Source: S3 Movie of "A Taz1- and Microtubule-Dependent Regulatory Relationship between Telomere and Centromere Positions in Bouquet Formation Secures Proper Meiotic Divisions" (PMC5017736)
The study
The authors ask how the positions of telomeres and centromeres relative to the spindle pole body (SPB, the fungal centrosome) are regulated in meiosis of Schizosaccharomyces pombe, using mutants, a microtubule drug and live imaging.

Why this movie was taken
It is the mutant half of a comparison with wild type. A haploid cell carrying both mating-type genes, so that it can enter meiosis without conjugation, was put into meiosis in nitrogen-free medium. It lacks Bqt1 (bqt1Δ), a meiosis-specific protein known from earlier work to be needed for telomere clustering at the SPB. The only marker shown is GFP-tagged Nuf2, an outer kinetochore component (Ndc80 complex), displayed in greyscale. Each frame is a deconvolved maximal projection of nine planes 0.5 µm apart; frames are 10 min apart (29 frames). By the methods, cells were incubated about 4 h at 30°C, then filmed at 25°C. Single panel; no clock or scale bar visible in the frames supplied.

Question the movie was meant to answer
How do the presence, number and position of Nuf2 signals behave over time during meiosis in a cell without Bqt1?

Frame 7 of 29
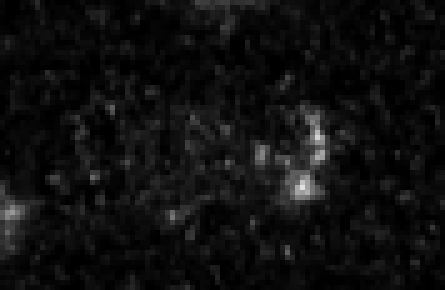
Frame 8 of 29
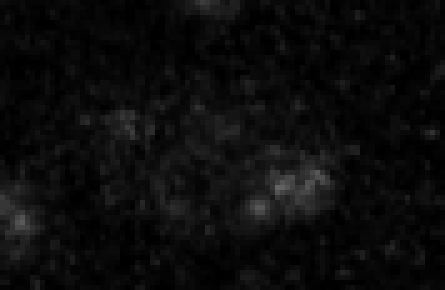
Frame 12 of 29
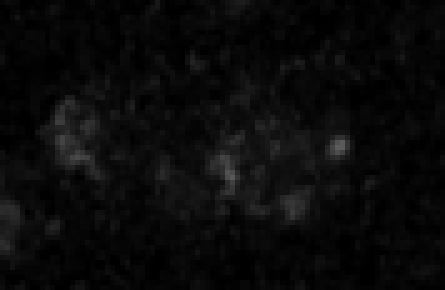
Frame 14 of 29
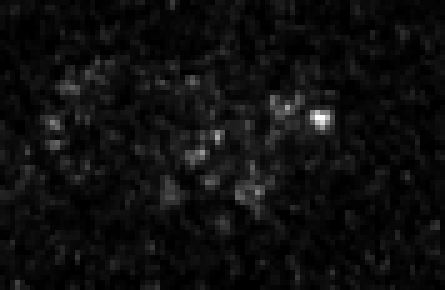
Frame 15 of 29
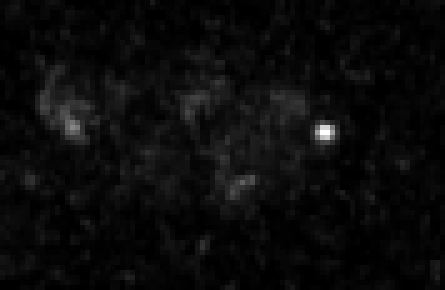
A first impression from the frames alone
Nuf2 reloads about two hours before meiosis I, so reloading is early and prophase is not clearly shortened. Seen: Nuf2 falls at frame 7, is visible again at frame 11 and bright by frame 15, but separate kinetochores appear only at frame 24. Loss to separation is thus about 170 min, with Nuf2 visible for about 130 min of it before separation. That total is close to the roughly three-hour absence the notes give for wild type. Inference: the length of prophase may be near normal while outer kinetochore reassembly is uncoupled from it and happens early, perhaps because centromeres near the SPB keep a local environment that favours assembly. Alternatively, Nuf2 never fully left and only dipped below detection.

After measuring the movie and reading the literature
Kinetochore protein returns early without the telomere bouquet
In one fission yeast cell that cannot gather its chromosome ends, an outer kinetochore protein drops out of sight for about 40 minutes and is visible again about two hours before the first meiotic division; the authors already plot and describe this early return, and the added idea that loss-to-division time is near normal does not hold.

The tests that would settle the interpretation could not be run: there is no meiotic clock besides Nuf2 itself, no live comparison by centromere position, and no calibrated intensity. What follows is about timing only.

In fission yeast the outer kinetochore protein Nuf2 leaves centromeres as meiosis begins and returns in late prophase. In this one bqt1Δ cell, Nuf2 sits at the SPB in 6 of 6 early frames, cannot be told from background in frames 7-10, and is the strongest spot in the cell, at the SPB, in frames 11-21. Kinetochores separate at frame 24: a 40 min gap, return 130 min before separation, 170 min from loss to separation. The one wild-type cell gives about 180, 30 and 210 min. The observation stands.

The interpretation is half right. Early return holds across plotted cells: more than 60 min before division in 9 of 12 bqt1Δ and 2 of 19 wild-type cells, with overlap at both ends. This cell is among the two earliest. But the claim that loss-to-division is near wild type compares it with wild type's absence time. Like for like it is about 160 min against 210 (Fig 5C), without overlap in my reading of 9 and 8 cells. Because loss itself is delayed, the interval says nothing firm about prophase, and a study of bqt1Δ zygotes found a longer horsetail stage. Loose coupling of reloading to division has weak support: return scatters more than loss in 9 mutant cells, but not more than return in wild type.

Whether Nuf2 really left is doubtful. Injected spots show that 20-70% of the earlier focus, depending on the frame, could remain unseen, and the strongest off-SPB spots fall in gap frames 7 and 9. The paper's still images find Nuf2 in about 95% or more of haploid bqt1Δ cells at 4-6 h (Figs 4D, 8B), whereas 10-13 of 37 filmed cells lack it at a given time (Fig 5A). Wild type shows no such mismatch. A dip below detection is thus about as likely as loss; filming temperature or cell choice could also explain the difference.

The core finding is in the source paper: a section heading states it, S3 is cited for it, Fig 5B shows this very cell, and Fig 5A and 5C plot the timings. The local-SPB-environment mechanism is untested. What remains new is a caution about the word 'absent', and interest is low.

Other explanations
(1) Nuf2 only dipped below detection: about 55% for this cell (raised from 40% after opening Fig 4). For: the detection limits and frame 7 spot above; and a mismatch inside the paper. Still images of haploid bqt1Δ cells show Nuf2 in about 95% or more of cells at 4-6 h (Fig 4D, repeated in Fig 8B +DMSO), while in Fig 5A about 13 of 37 filmed cells lack it at 60 min and 10 of 37 at 120 min (my reading). Wild type agrees between the two (about 60-70% lacking). Weaker live exposures could hide a dim focus; different temperature (25 vs 30°C) or selection of filmed cells could also explain it. Against: nothing convincing at frames 8 and 10. The early recovery stands under this rival, but would be a brightening rather than a reload.
(2) Focus, bleaching or deconvolution artefact: about 5%. The SPB stays bright (226-251); blurred frames 5 and 11-13 show the dot, equally blurred frame 10 does not.
(3) Autofluorescence or a neighbour taken for the returning dot: about 2%. It follows the SPB through a 137 px jump.
(4) Delayed meiosis I makes return look early: about 15% as a contribution. PMC5674143 finds a longer horsetail stage in bqt1Δ zygotes. Against as sole cause: loss to return is 40 vs 180 min here, and 40-110 min in 9 of 9 plotted bqt1Δ cells that divided.
(5) Near-normal prophase with early reloading: not testable, and its stated support is contradicted by Fig 5C.

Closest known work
PMC5017736 (opened; the source): same cell, measurement and direction. What is left: only the explicit comparison of loss-to-division time (plotted, not discussed), the detection limit, and the Fig 4D/5A mismatch. PMC5674143 (opened): live bqt1Δ zygotes have an extended horsetail stage, and an extended post-horsetail stage only when the SPB is defective; no Nuf2 and not haploid; it argues against unchanged prophase. PMC1899494 (opened, review): in wild type the Ndc80-Mis12-Spc7 complex leaves on meiotic entry and returns in late prophase; no bqt1Δ timing. PMC5655150 and PMC8254699 (abstracts only): budding yeast outer kinetochore removal via Ndc80 level; another organism and mechanism.

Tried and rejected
Global brightest-spot tracking, which picks autofluorescence in frames 7-10. High SPB rank in frames 7-10 as proof of residual Nuf2: the patch beside it confounds this. Intensity rise as loading kinetics: saturation and variable deconvolution. Filming window (250 vs 320 min) as sole cause of the shorter bqt1Δ loss-to-division: survives truncation, though censoring is not fully removed. My first draft compared only 8 wild-type return times; all 19 readable ones were then used, which added overlap (a wild-type cell at 110 min, a bqt1Δ cell at 10 min). Return scatter as a bqt1Δ-specific feature: not significant against wild type (p=0.23). All Fig 5A values are manual readings to about 10 min.

